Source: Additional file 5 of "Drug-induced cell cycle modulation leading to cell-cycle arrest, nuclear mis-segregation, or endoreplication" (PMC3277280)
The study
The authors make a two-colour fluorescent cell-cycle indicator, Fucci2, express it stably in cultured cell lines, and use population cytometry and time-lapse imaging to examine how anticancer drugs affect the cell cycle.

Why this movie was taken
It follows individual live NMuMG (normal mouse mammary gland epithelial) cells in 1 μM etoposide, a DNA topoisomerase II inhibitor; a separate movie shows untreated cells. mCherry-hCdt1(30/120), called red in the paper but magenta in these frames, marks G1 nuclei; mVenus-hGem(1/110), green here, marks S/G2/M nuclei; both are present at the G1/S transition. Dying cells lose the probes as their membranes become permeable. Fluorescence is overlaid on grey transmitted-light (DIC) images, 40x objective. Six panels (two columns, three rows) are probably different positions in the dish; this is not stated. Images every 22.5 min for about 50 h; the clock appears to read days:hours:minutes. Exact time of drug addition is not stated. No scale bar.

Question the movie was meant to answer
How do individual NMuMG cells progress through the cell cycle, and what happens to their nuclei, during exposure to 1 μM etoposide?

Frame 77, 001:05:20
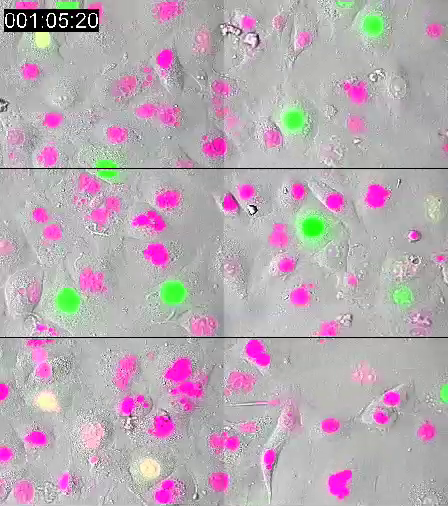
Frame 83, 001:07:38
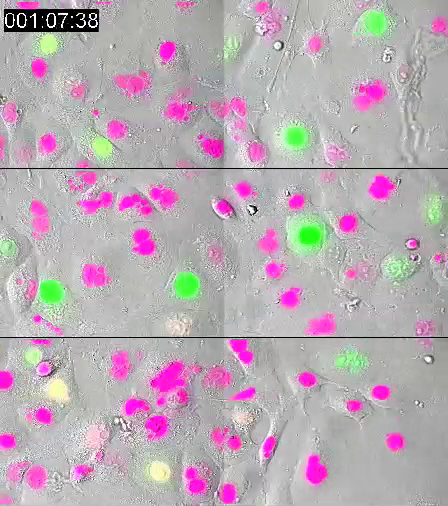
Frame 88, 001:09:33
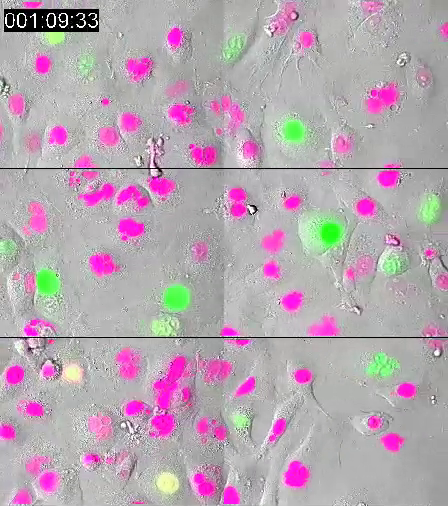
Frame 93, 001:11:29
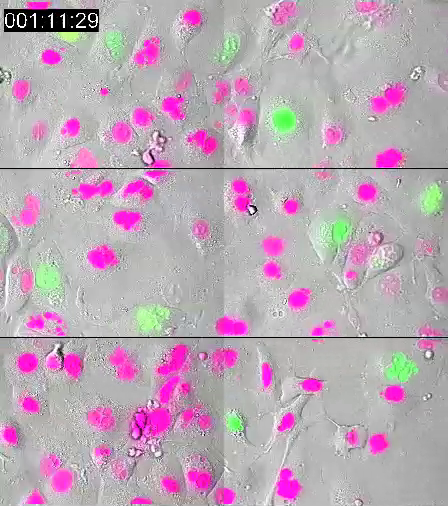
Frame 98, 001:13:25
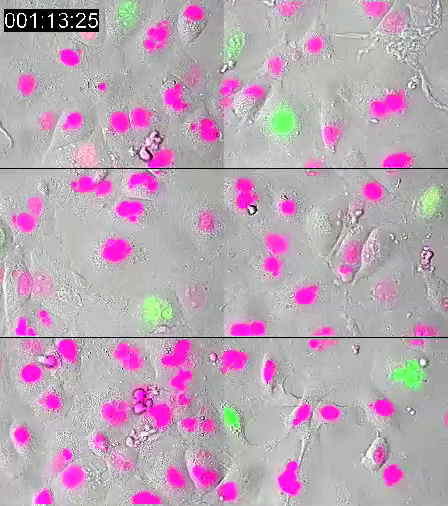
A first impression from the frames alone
Re-entered S phase in misshapen nuclei lasts a similar time (about 7-8 h) and ends by mitotic skipping, like an endocycle. Seen on the contact sheets: at least four separated nuclei, mostly mottled or lobed, become geminin-positive within roughly 001:06-001:09 and lose geminin at about 001:13-001:17 without rounding. Each is positive for about 7-8 h. In contrast, some first-round geminin-positive nuclei hold for more than 20 h before dividing or skipping. A neighbouring granular nucleus was positive for only about 4 h, so the window is not universal. Inference: the first geminin-positive period is a damage-held G2. The second may be a timed S phase ending directly in APC/C-Cdh1 activation, as in an endocycle. Drug-induced endoreplication is known in general; the contrast between two timing regimes in the same dish is the new part.

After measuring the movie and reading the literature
A few failed-division nuclei restart, then skip division
In one dish of drug-damaged cells, five lumpy nuclei, at least two of them traced back to a failed division, switched an S/G2 marker on for roughly 5-9 hours and then off without dividing, a sequence the authors said they did not see; that this period has a fixed length is not supported.

What cannot be tested comes first: this movie has no DNA content, EdU or PCNA, so 'S phase' and 'endocycle' are inferences from geminin and Cdt1 fragments. The fixed-duration claim was tested and came out against the first reader.

Cells entering mitosis in 1 uM etoposide often fail and flatten into one cell with a misshapen magenta nucleus, which the paper draws as an end point. Some of these nuclei go on. Of six misshapen nuclei that turned green late, five (A, B, C, D, F) lost green and became magenta where they sat, without rounding and dividing; the sixth, E, was leaving the field. For two the earlier failed mitosis is clear: A rounds at frame 47, blebs at 50 and is lobed by 58; D rounds at 39-41, blebs at 42, and has one misshapen nucleus by 48. For B, C and F it is probable. About 60-67 magenta objects were present (rough), so this is a small minority.

On timing, A-E last 7.3-9.3 h by threshold, but F lasts about 5 h. G, compact and untraced, stays green at least 18 h. First-round periods ending in mitosis run 5-20 h in selected tracks and overlap; only two first-round skippers, 29-30 h, are clearly longer. Untreated S/G2/M is 4.6-8.1 h. A smooth nucleus at the same dose has a second green period of about 33 h. Ordinary S/G2 followed by exit without mitosis suffices; no special timer is needed.

The behaviour was not repeated in the four other movies opened; two follow single smooth nuclei and cannot test it, the 10 uM movie showed none, and the control lacks such nuclei.

The source paper already plots a 9.3 h second period with skipping from a normal-looking daughter, and 3.3 h in its sister (Fig 6C). It also states that mis-segregation and endoreplication were mutually exclusive, with no transition seen. A and D, and probably B, C and F, speak against that sentence. Re-entry into S phase after slippage under genotoxic drugs is reported in breast cancer cells, so this is a new case of a known kind. EdU or DNA content in nuclei tracked from a failed mitosis would decide whether it is endoreplication.

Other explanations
1. A special timed endocycle S phase (the reader's reading). For: A-E cluster at 7.3-9.3 h, shorter than the two first-round skippers at 29-30 h. Against: F at 4.6-5.8 h; E's end unsafe; first-round periods ending in mitosis cover 5-20 h and overlap; S11's second round is about 33 h at the same dose; Fig 6C shows 9.3 h and 3.3 h. About 15%.
2. Ordinary-length S/G2 followed by damage-induced G2 exit, no special timer. For: untreated S/G2/M is 4.6-8.1 h and second periods overlap or slightly exceed it. Against: mechanism untested. About 65%; preferred for the timing.
3. Mis-linked first-round G2 nuclei that become mottled on exit. This does happen to A's smooth neighbour (track 34). Excluded for A and B, which are misshapen and magenta before turning green; unlikely for C, D and F; possible for E. About 10%.
4. Geminin lost through death or leakage. Against for A-D and F: nuclei persist and hCdt1 returns. Likely for the double-positive cell that broke up. Under 5%.
5. Display scaling or bleaching. Against: neighbouring nuclei change in opposite directions in the same frames. Under 5%.

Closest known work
Nearest opened, apart from the source: PMC12871375 (passages only). Breast cancer cells under genotoxic drugs reach polyploid G0 by G2 exit or mitotic slippage, and some re-enter a second S phase without dividing, including T47D cells after slippage. Same: S-phase re-entry after a failed mitosis under DNA damage. Differs: PARP inhibitor and other drugs, other cells, PCNA and CDK2 reporters, highly variable waiting times.
PMC3277280 (source, opened): plots one 9.3 h second period with skipping in a normal-looking nucleus; denies a transition between mis-segregation and endoreplication.
Abstracts only: PMC12316910 (G2 damage causes mitotic bypass to tetraploid G1), PMC13672370 (slippage gives misshapen nuclei), PMC5177773 (FUCCI imaging of paclitaxel-induced giant cells).
Left as new: only that in this etoposide/NMuMG dish misshapen post-mitotic nuclei follow this route, against the source paper's statement.

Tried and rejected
The two-timing-regimes claim: rejected as a rule, because F is shorter, first-round periods ending in division overlap, and S11 and Fig 6C show about 33 h and 3.3 h. The suspicion that A was its smooth first-round neighbour: rejected frame by frame. G as a misshapen counterexample: kept only as a caution, since it is compact and its history unknown. A full automatic first-versus-second comparison: not completed, because tracks break in crowded early fields. An exact fraction of misshapen nuclei re-entering: not obtained; segmentation merges and splits nuclei.

